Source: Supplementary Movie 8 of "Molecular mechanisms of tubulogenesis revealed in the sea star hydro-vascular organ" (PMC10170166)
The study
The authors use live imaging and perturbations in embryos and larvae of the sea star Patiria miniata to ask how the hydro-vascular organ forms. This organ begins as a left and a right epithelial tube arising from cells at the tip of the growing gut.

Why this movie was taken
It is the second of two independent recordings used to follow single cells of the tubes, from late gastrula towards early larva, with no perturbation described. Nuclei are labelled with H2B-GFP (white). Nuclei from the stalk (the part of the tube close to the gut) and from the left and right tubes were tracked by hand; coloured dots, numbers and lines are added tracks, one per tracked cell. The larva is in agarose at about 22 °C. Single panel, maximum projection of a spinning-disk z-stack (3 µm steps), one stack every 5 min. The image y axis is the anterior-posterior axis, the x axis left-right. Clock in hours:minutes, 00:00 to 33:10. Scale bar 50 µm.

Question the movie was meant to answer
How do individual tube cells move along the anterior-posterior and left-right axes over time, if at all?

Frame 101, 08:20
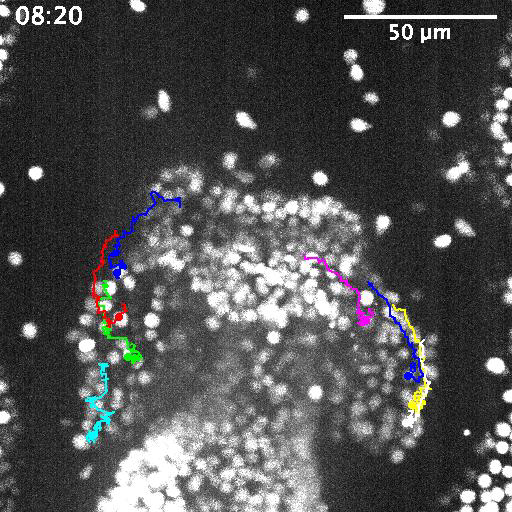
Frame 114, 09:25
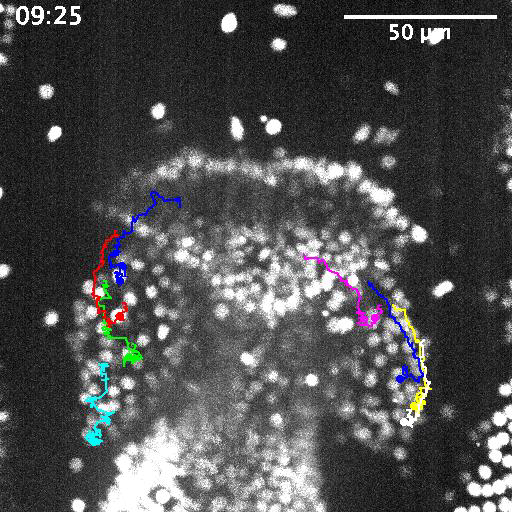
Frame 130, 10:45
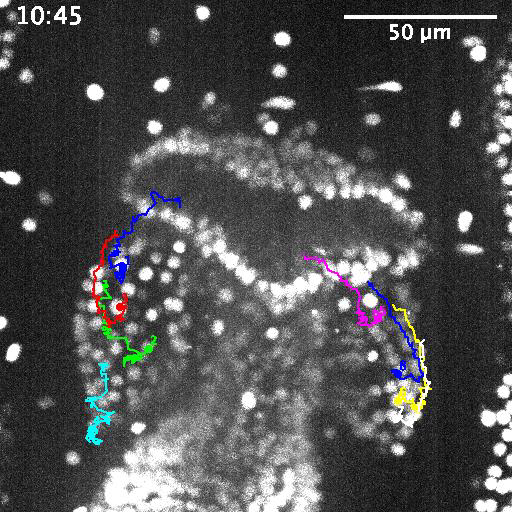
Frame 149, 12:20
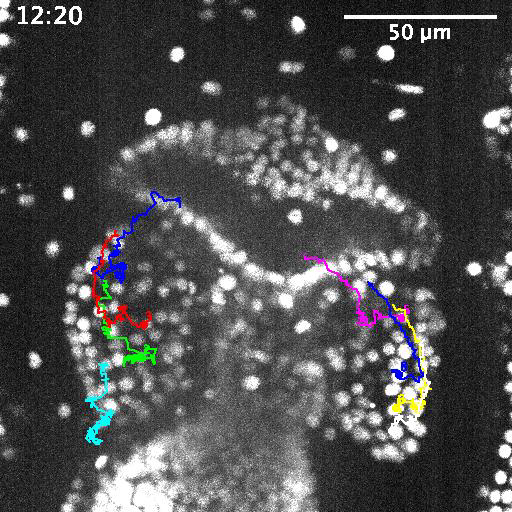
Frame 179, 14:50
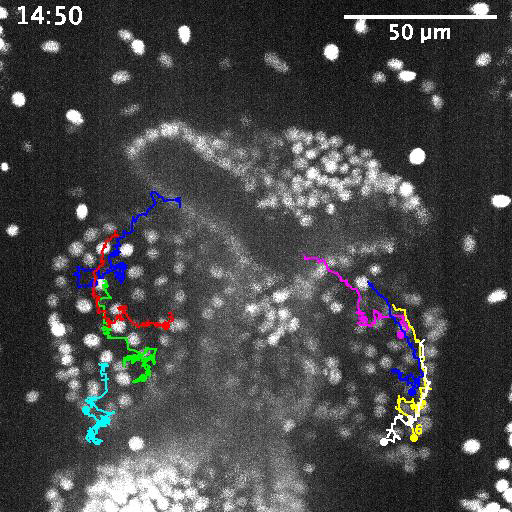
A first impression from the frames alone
A near-tip tube cell goes posteriorly, then returns almost to its starting level while the tube persists. Seen: cell 4 moves posteriorly until about 09:00, then anteriorly by roughly 20 µm, mostly before 19:00, ending only about 5 µm behind its start. Neighbouring cells 1-3 keep a net posterior displacement of 20-25 µm. The tube does not retract by a matching amount. Inference: wall cells may recirculate, or be displaced by cells added at the tip, so tube length and cell position are uncoupled. A simple model of one-way migration toward the tip does not predict this.

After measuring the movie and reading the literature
Returning tube cell: the tube's end retreats too
One tracked cell near the end of a sea star larval tube does drift back toward the head, but the end of that tube drifts back as well in the image, so the movie does not show that the cell travels along the tube.

The first reader saw cell 4, the lowest tracked nucleus of the left-hand tube, move posteriorly and come back while the tube seemed to keep its length, and proposed that wall cells recirculate or are displaced by cells added at the tip.

What went against a firm answer comes first. Two tests are needed: that the track follows one nucleus, and whether the cell keeps its distance from the tip. Neither is decisive. At about frames 130-160 no clear nucleus is visible under the marker, and a contrast test was inconclusive. The cell-to-tip gap looked constant with one detection setting (3.8 to 4.6-4.8 µm), but across nine settings its change ranged from -4.9 to +10.5 µm. The interval included zero in 8 of 9; one showed a real increase.

The movement itself is there, in this one cell. It goes up to 27 µm posteriorly, returns about 16 µm by window medians, and ends about 7.5 µm behind its start. Cells 1-3 stay 22-23 µm posterior, 3 of 3.

The statement that the tube does not retract is not borne out. The lowest nucleus of the left tube moves anteriorly in 9 of 9 settings, by 6.5-22 µm, clearly so in 6 of 9. A gap increase as large as the whole 16 µm return is outside the interval in 6 of 9. So at least much of the return is probably shared with the tube's end; several micrometres of movement through the wall remain possible.

The second recorded larva agrees on the tip: its left tip retreats by 8.5-8.9 µm. The right tips do not retreat in either larva. Left tip retreat is therefore 2 of 2 and right 0 of 2, in two larvae only. The cause is untested. Shortening as the tube widens, tilt, bending and gut reshaping all fit a projection.

The source paper already shows the cell's return. In Supplementary Fig. 2b cell 4 is low at 10:00 and near its start level at 33:10, and Fig. 2e plots tracks that turn anteriorly after 10 h. The passages read do not mention tip retreat, and say cells keep their relative positions in phase 2. Summary drawings show growth only. The nearest outside work, retrograde flow in mouse mammary branches, concerns cells moving relative to an advancing tip, which is not shown here.

Conclusion: a real track whose contrast with a stationary tube fails, so recirculation is not supported, though not excluded. What remains is a small left-tip pull-back in two larvae, needing 3D data.

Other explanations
1. Track error or identity swap (about 20%). For: at about f130-160 the dot lies in its own trail with no clear nucleus under it, and nearby tip nuclei are dim; at f157-164 it sits beside bright nuclei. The contrast test was inconclusive, 7-28 usable frames per window, values -33 to +42. Against: an independent tip measure also retreats, which explains tip motion but does not prove the cell's identity.
2. Recirculation in the wall, or displacement by cells added at the tip (about 15%, raised after). For: low-threshold detection gives gap increases of 5-10 µm, and the paper reports more proliferation in middle and tip than in stalk at early stages (Supplementary Fig. 3). Against: at the two higher thresholds the gap change is -4.9 to +4.4 µm with all intervals including zero; low-threshold blobs may be haze or mesenchyme (inference).
3. Whole-larva movement alone (about 5%). Against: cells 1-3 do not return, and the right tip does not shift (-1.3 to 0 µm in 3 of 3 settings) while cell 6 moves posteriorly. Tilt about an axis that affects one side more is not excluded.

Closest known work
Nearest: PMC10170166 (source, opened). Same movie and cell; the return is visible in Supplementary Fig. 2b. What is left: retreat of the left tip, 2 of 2 larvae, not stated in the passages read.
PMC10300433 (opened at "retrograde" passages; mouse mammary gland): retrograde flow of lagging cells from tip to duct. Like the reader's inference, but there cells change place relative to an advancing tip; here the tip itself retreats and relative movement is unproven.
PMC4760680 (opened at "trunk" passages; mouse ureteric bud): some tip cells lag and end in the trunk; same difference.
PMC4251826 and PMC9001670: title and abstract opening only; tube elongation by intercalation in Drosophila, hydrocoel lobes in a sea cucumber. Not the same event.

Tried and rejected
My first claim of a constant cell-to-tip gap rested on one detection setting and did not hold across settings, so it was withdrawn. A first run of that test returned no output. The row-profile tip edge failed, since thresholds were rarely crossed above haze. Gut-top position was unstable, so no stomach displacement is claimed. The last window, f351-395, put the tip above cell 4 and is not used. The first track read-out was revised in a check. A suspected missing marker at f120-160 was not established: the trail keeps growing slowly. The identity contrast test was inconclusive. A frame-difference check showed no stage jump or splice.

